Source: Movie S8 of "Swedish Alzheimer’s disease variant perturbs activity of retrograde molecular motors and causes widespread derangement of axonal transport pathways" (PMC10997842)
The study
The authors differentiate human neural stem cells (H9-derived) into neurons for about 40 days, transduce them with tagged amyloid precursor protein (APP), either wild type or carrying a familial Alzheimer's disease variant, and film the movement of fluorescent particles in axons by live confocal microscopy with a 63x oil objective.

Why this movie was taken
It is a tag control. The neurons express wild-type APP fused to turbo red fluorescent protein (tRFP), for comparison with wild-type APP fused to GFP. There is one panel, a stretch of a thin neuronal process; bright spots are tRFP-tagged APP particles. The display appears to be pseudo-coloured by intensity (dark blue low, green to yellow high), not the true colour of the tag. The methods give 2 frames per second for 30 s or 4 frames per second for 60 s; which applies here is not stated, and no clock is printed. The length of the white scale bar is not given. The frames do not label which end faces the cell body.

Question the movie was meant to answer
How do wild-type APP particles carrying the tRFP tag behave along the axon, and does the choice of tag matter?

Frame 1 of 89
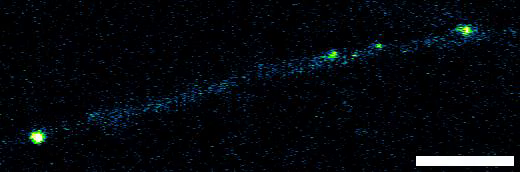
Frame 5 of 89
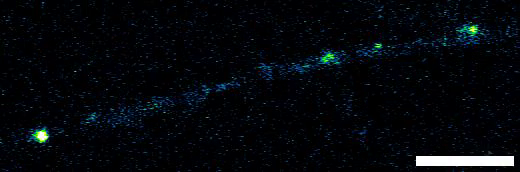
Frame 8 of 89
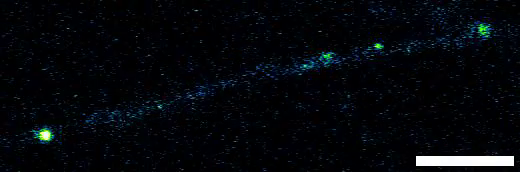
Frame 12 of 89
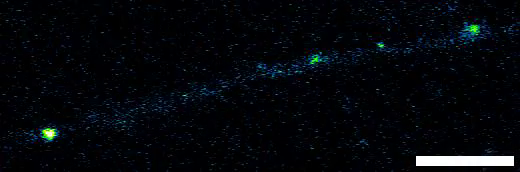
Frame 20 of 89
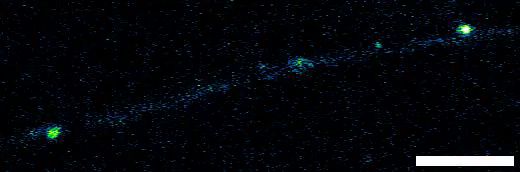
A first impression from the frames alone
The small compartment 'left behind' by the largest carrier seems to be there from the start, and the two pass at different lateral positions. SEEN: a faint concentration recurs at essentially the same place in frames 1, 5 and 28, well before the intense carrier arrives. It forms the dim tail or lobe on the carrier's leading side at about 46-63, the upper or rear lobe at about 73-78, and the isolated spot at 81-86. The spot sits slightly toward the upper edge of the axon, while the carrier's centre goes by on the lower side. INFERENCE: this is one long-lived parked APP compartment that a large cargo squeezed past. That extends the note's evidence (frames 63-66 only) back to the first frame and further weakens fission. It also suggests that a large organelle can overtake a stationary one side by side in a thin axon. The early sightings are close to shaft noise and lie where visible shaft signal begins.

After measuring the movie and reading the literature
Big APP cargo passes a small parked spot
In one film of one human axon, a large APP-filled carrier slowed just short of a fixed point, slipped past it on one side and left a small stationary spot there; a faint spot was seen at the same place in the first three seconds, but not for about 12 seconds in between.

As the largest APP carrier moves along this axon it leaves a small dim spot behind. The reader proposed that the spot was parked there from the first frame and that the two passed side by side. From one encounter in one axon, the passing is supported; continuous presence is not shown.

First, what failed. From frame 8 to 44 the site cannot be told from shaft, and by 30-44 it is below what a spot of one fifth the late brightness would give. Another small spot stayed visible. A focus change could hide it: shaft and left carrier dim and recover together, which bleaching cannot do. But the left carrier gets slightly narrower when dim, not wider, and the site fades before the carrier loses much. So the reason for the gap is unknown. The carrier's intensity is too scattered and saturated to test fission or transfer.

What was seen. The film is 60 unique frames, 30 s, and the legend puts the cell body to the left, so the carrier is anterograde. A local peak in frames 1-10 lies 0.3 um from the late spot. Only frames 1 and 5 are clear at that place; chance level is 0-2.6% of shaft positions depending on the search, with the site chosen in hindsight. The frame 28 sighting is noise level.

In frames 63-83 a freely placed second component lies at x 89-90 in 5 of 7 frame pairs while the carrier goes from 84 to 109. The carrier's path runs 0.68 um to the side, compared with widths of 0.7 and 1.0 um. The slowest 3 s stretches of the whole track fall in frames 42-59, about 1 um short of the spot; that the spot caused this is untested. The lobe in those frames could equally be a protrusion of the paused carrier.

The spot ends more than twice as bright as it began at matched shaft and carrier brightness, which keeps deposit or transfer open at about one in four.

Movie S4 has one possible pass, but its spot later drifts; S5 shows none clearly.

The source paper uses S8 as a tag control, and Figs 1, 3, S2 and S4 show nothing like this. Slowing at and passing of stationary organelles is known for mitochondria and, by title, in Che et al., which I could not open. What is left is a single APP case. A fast z-stack with unsaturated raw intensities would decide.

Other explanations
1. Carrier deposits APP at the site (protrusion and scission, or exchange with an existing compartment), about 25%. For: strong signal there appears only once the carrier pauses about 1 um away, as a lobe on the carrier; brighter at the end than at the start; the focus account failed the width test. Against: punctum at the same place in frames 1 and 5; no measurable carrier loss, though scatter and saturation make that weak.
2. Early punctum unrelated (passing vesicle or texture where visible shaft begins) and a second vesicle parked there later, about 15%. For: site chosen with hindsight, only 2 clear frames, absence over frames 8-44; the shaft edge at x=88 is a multiple of 8 and a compression block pattern is present. Against: 0.3 um coincidence, 0-2.6% chance level; no incoming track seen in the kymograph, but a dim one would be missed.
3. Late spot is compression or smear, about 3%. Against: late block 40 against a shaft 99th percentile of 16, although it dims in frames 84 and 89 (30 and 23).

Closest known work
Nearest opened: PMC6579510 (eLife 2019, passages read). Same: anterograde organelles shift to slower movement where a stationary organelle sits, and pass it. Differs: mitochondria, zebrafish in vivo, many events. Left as new: one APP carrier in a human axon with a measured lateral offset.
PMC6823667 (review, passages read): stationary cargo impedes moving cargo; motors can switch tracks to bypass.
PMC4695265 (Che et al. 2016, 'Cargos slow down when crossing stationary organelles'): title known; could not be opened. Probably closer than the above, so novelty cannot be claimed against it.
PMC9359993 (kiss-and-run of sorting endosomes, abstract opening only): bears on the transfer rival.

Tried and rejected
- Averages of frames 1-40 and 11-40 for a persistent punctum: none above shaft texture; injection shows late brightness would have been seen.
- Carrier width as a test of defocus: left carrier narrower when dim, so against; right carrier wider when dim at the end, so for.
- Carrier intensity budget for fission: scatter and saturation too large.
- Free two-Gaussian fits at 72-80 jumped to shaft ahead; free three-Gaussian fits fail in 2 of 7 pairs.
- Carrier-locked control cannot separate protrusion from fixed spot during the pause.
- Bleaching as the sole cause of dimming: rejected, brightness recovers.
- Frame 28 sighting: duplicates 27, within noise.
- S4 as a clean repeat: the spot later drifts.

